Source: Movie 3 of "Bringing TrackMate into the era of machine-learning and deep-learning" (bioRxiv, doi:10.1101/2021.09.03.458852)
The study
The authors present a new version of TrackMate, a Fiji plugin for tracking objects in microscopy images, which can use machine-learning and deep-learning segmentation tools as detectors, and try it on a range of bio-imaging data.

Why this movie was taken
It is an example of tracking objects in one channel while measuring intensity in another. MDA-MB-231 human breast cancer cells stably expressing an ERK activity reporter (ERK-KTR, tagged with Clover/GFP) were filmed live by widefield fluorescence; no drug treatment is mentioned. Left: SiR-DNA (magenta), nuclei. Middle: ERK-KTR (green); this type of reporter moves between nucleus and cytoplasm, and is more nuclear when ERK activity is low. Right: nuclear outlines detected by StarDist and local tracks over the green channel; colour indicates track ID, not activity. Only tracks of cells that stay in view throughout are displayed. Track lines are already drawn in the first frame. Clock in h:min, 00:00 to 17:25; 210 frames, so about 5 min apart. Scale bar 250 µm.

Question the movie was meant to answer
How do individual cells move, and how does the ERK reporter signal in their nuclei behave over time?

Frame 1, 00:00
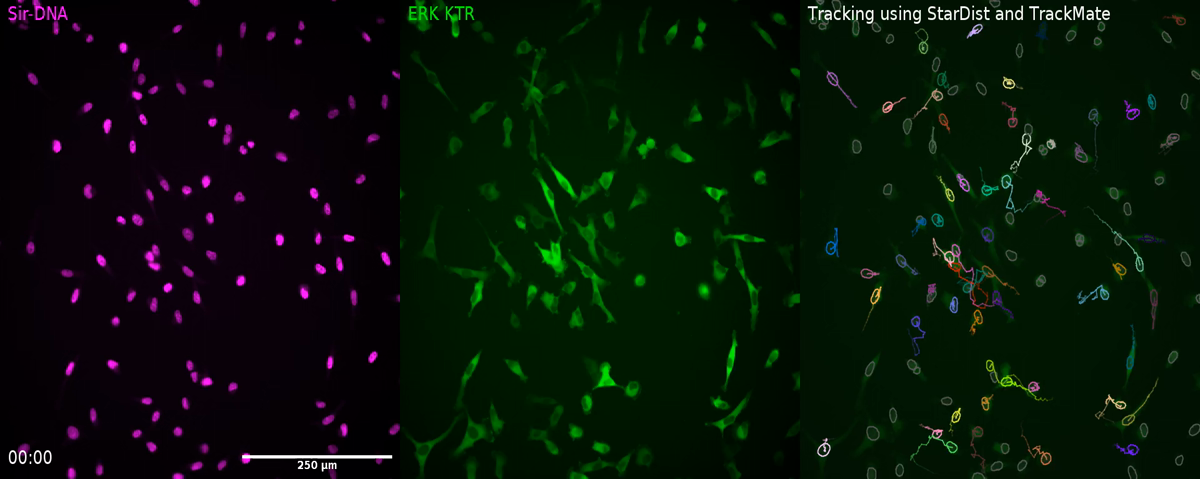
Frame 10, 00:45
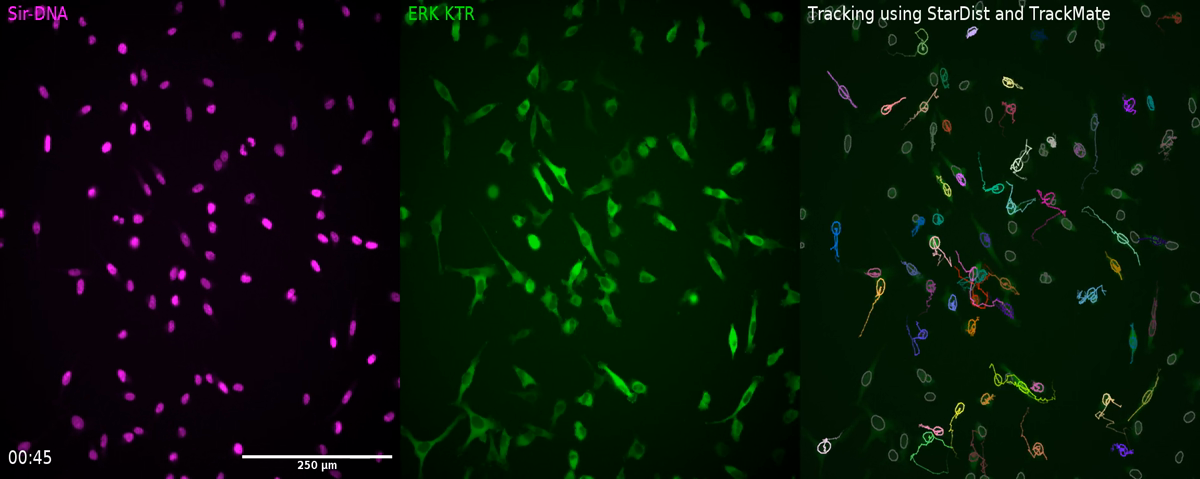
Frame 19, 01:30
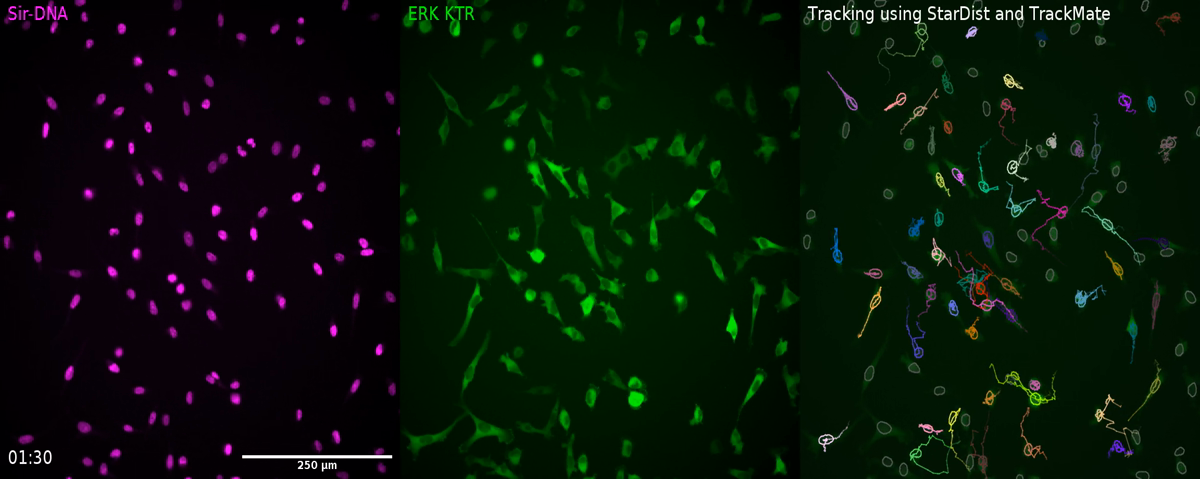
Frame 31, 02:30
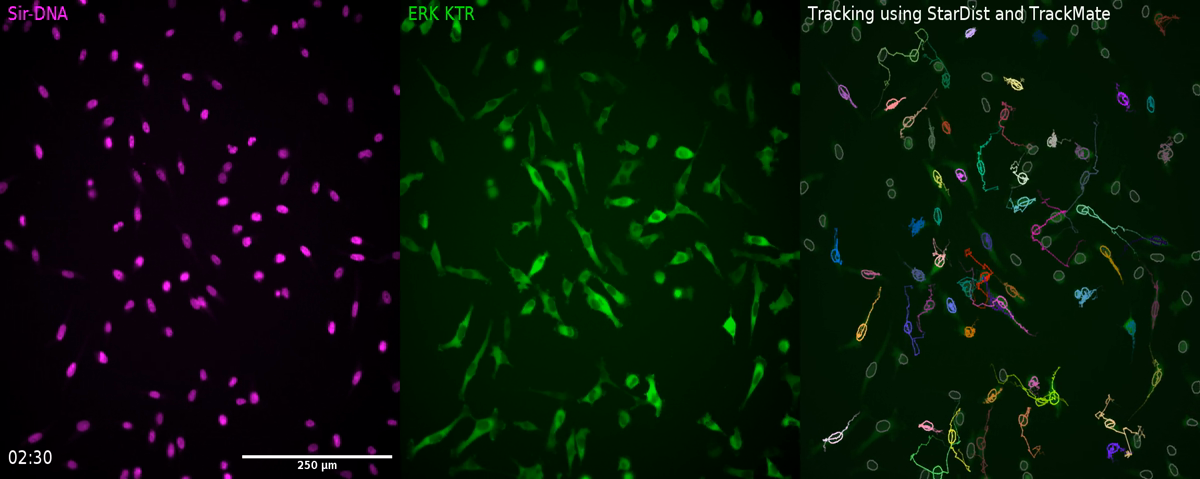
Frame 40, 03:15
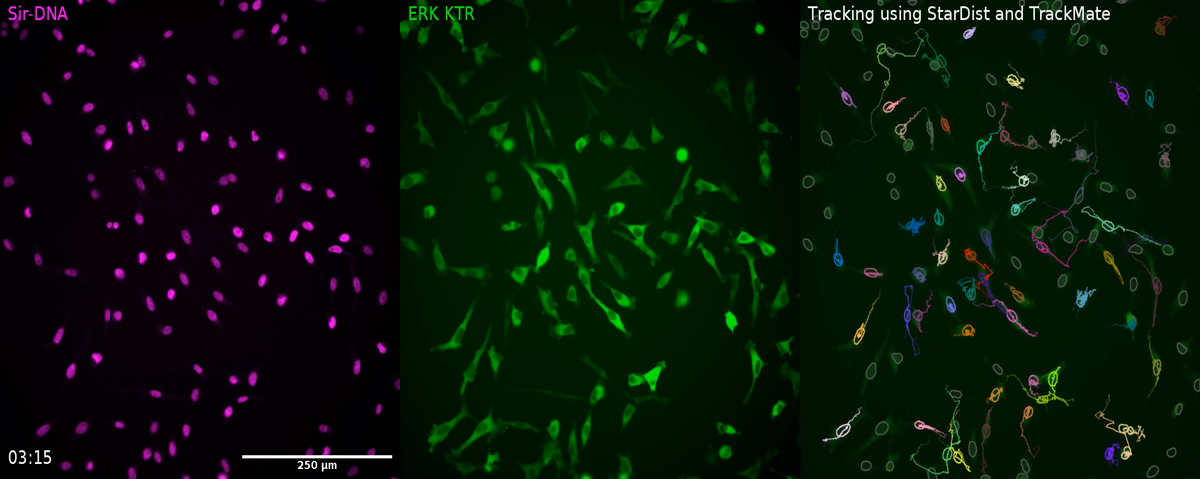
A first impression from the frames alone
Mitotic outcome splits into two classes: division within about two hours or very long failure, with failures concentrated in later entrants. In the rounded cells timed in the notes, every division comes about 30-120 min after rounding. Non-dividers stay round from nearly three hours to many hours, with almost nothing between. Of about eight long-held cells, only one rounded before 07:30 (at 01:10). The others rounded at about 07:35, 08:10, 09:35, 10:50, 11:45, 12:10 and 13:10. Among cells rounding before 07:30 the ratio is about seven divisions to one failure; afterwards it is roughly nine or ten to seven. Dividers took no more than two hours, so most failures are not simply cut off by the movie's end. Cells round at 10:40-11:20 divided unusually fast (about 30-60 min in several cases), so mitosis did not slow uniformly. Inference: cells entering later may carry light, SiR-DNA or replication damage accumulated in earlier phases, giving an all-or-none failure. Counts are by eye and small.

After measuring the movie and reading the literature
Some cells stall in division for hours
In a 17-hour film of breast cancer cells given no drug, 18 of 26 clearly followed rounded cells split within 35-130 minutes and 8 stayed undivided for about 3 to 10 hours; the stalls looked commoner late in the film, but every test of that timing came out non-significant.

The first reader saw two fates for cells that round up to divide, with failures crowded late. The two fates are there. The crowding is not established, and the tests that could show a cause (dye-free and low-light arms, damage or checkpoint staining) cannot be run on this video.

I built a census from two independent detectors, round GFP and condensed DNA, then read onset and outcome frame by frame. Of 26 clear cases, 18 went from rounding to anaphase in 35-130 min. Eight did not divide: one respread after 395 min with a multilobed nucleus, one exited at 175 min with a single nucleus, one collapsed after 295 min, and five were still round after 260-590 min. Durations fitted to the dividers rarely reach that tail, though the 175 min cell is near the border.

Before 07:30, 1 of 9 failed; afterwards, 7 of 17 (p=0.19). A probable early failure at the top edge takes this to p=0.41. Entry time does not predict fate by rank test (p=0.60) or logistic fit (p=0.50), nor after allowing for position (p=0.28). The lean may be chance. Late dividers were faster than early ones (55 v 97.5 min, p=0.026, unplanned), which fits the reader's remark that mitosis did not slow uniformly.

One thing was added. In 3 of 8 failures, and in one cell cut off by the film's end, the DNA signal peaks and then falls below 0.80 of its early value within about 100-130 min, against 0 of 5 dividers still undivided by then. Three failures do not show it, and cell outlines soften in the fading cells, so defocus may contribute. Plate scattering in prolonged arrest is known (PMC3149067); chromosomes are not resolved here.

Cause is inference. The cells carried 250 nM SiR-DNA and were imaged every 5 min for 17 h. Published work ties this dye or light to segregation errors, fewer entries and longer mitoses in later entrants. Failures lie slightly nearer the centre (p=0.06), and roughly 21 late divisions in two other SiR-DNA films resolved promptly, in another line on another microscope. A background failure rate remains nearly as good.

The paper reports none of this. It is best read as a new case of known imaging-related or spontaneous mitotic failure. A practical caution follows, by inference: a rounded mitotic cell has no nucleus, so its 'nuclear' reporter value is not ERK activity.

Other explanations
1. Constant background failure in MDA-MB-231 with chance clustering, about 35%. For: every entry-time test is non-significant (p=0.10 to 0.69), and one clear and one probable failure are early. Against: 7 of 8 clear failures start after 07:30. No untreated failure rate for this line was found.

2. Cohesion fatigue (plates scattering under prolonged arrest), a mechanism compatible with either cause, about 25% for the 3 of 8 cells whose DNA fades. For: PMC3149067 describes plates that scatter, then long rounding, death or exit. Against: 3 of 8 show no early fading; chromosomes are unresolved at about 1.7 um per pixel; GFP edges soften by 9-19% in the same cells, so defocus may explain part.

3. Not mitotic, about 10% for the class. For: many motile interphase cells round up here; 3 of 8 show a weak SiR rise. Against: abrupt rounding, lost dark nuclear hole, condensed DNA by eye in most. Least clear: the 09:30 cell.

4. Reporter overexpression, about 10%. For: failures brighter in GFP (median 201 v 143, p=0.06; late only p=0.09). Against: confounded with central position and display clipping; equally bright cells divide in 45 min.

5. Film's end cuts them off: rejected for all 8 (held at least 175 min); applies to two other cells.

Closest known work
Nearest: PMC10620154 (opened by keyword). RPE1 cells under high blue light: later entrants take longer in mitosis, alignment is slower. Same: mitosis judged against entry time during imaging. Differs: graded lengthening to about 29 min, no death. Left as new here: only a descriptive all-or-none split (8 of 26) in another line, without a proven time trend or cause.

PMC10509460 (opened by keyword): dose-, time- and light-dependent SiR-DNA effect in four lines. Same: dye, nanomolar dose. Differs: normal congression, then anaphase bridges.

PMC5962532 (opened by keyword): SiR-Hoechst causes DNA damage responses and G2 delay; fewer entries at 0.25 uM; completed mitoses normal in length. Differs: the block is before mitosis.

PMC3149067 (opened by keyword): plates scatter in imposed metaphase arrest, then cells die or exit. Same: plate loss in rounded cells. Differs: arrest imposed by genes or drugs, chromosomes resolved.

Not opened: PMC3492190 (cohesion fatigue); PMC7215480 and PMC9960874 (slippage in MDA-MB-231 after doxorubicin).

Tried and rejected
Repeated or spliced frames: none (frame differences 2.15-2.75). GFP round-object detection alone was too permissive, so a DNA-based detector was added. Rejected as non-mitotic by eye: a small bright upper-right cell, apoptotic bodies at (229,286) and (205,375), and central bright cells that round and respread with an intact nucleus. The scale bar gave false DNA tracks. An earlier claim that plates fade while cell edges stay constant was narrowed: measured in all cells, edges soften 9-19% and only 3 of 8 fall below 0.80. SiR level just after rounding did not separate outcomes (p=0.48). Central cells only (within 180 px): 1 of 6 early and 7 of 13 late fail, still few. A first plate detector in Movies 1 and 7 found mostly interphase nuclei and debris; a stricter filter found clear plates. One search for ERK-KTR division failure found nothing relevant.

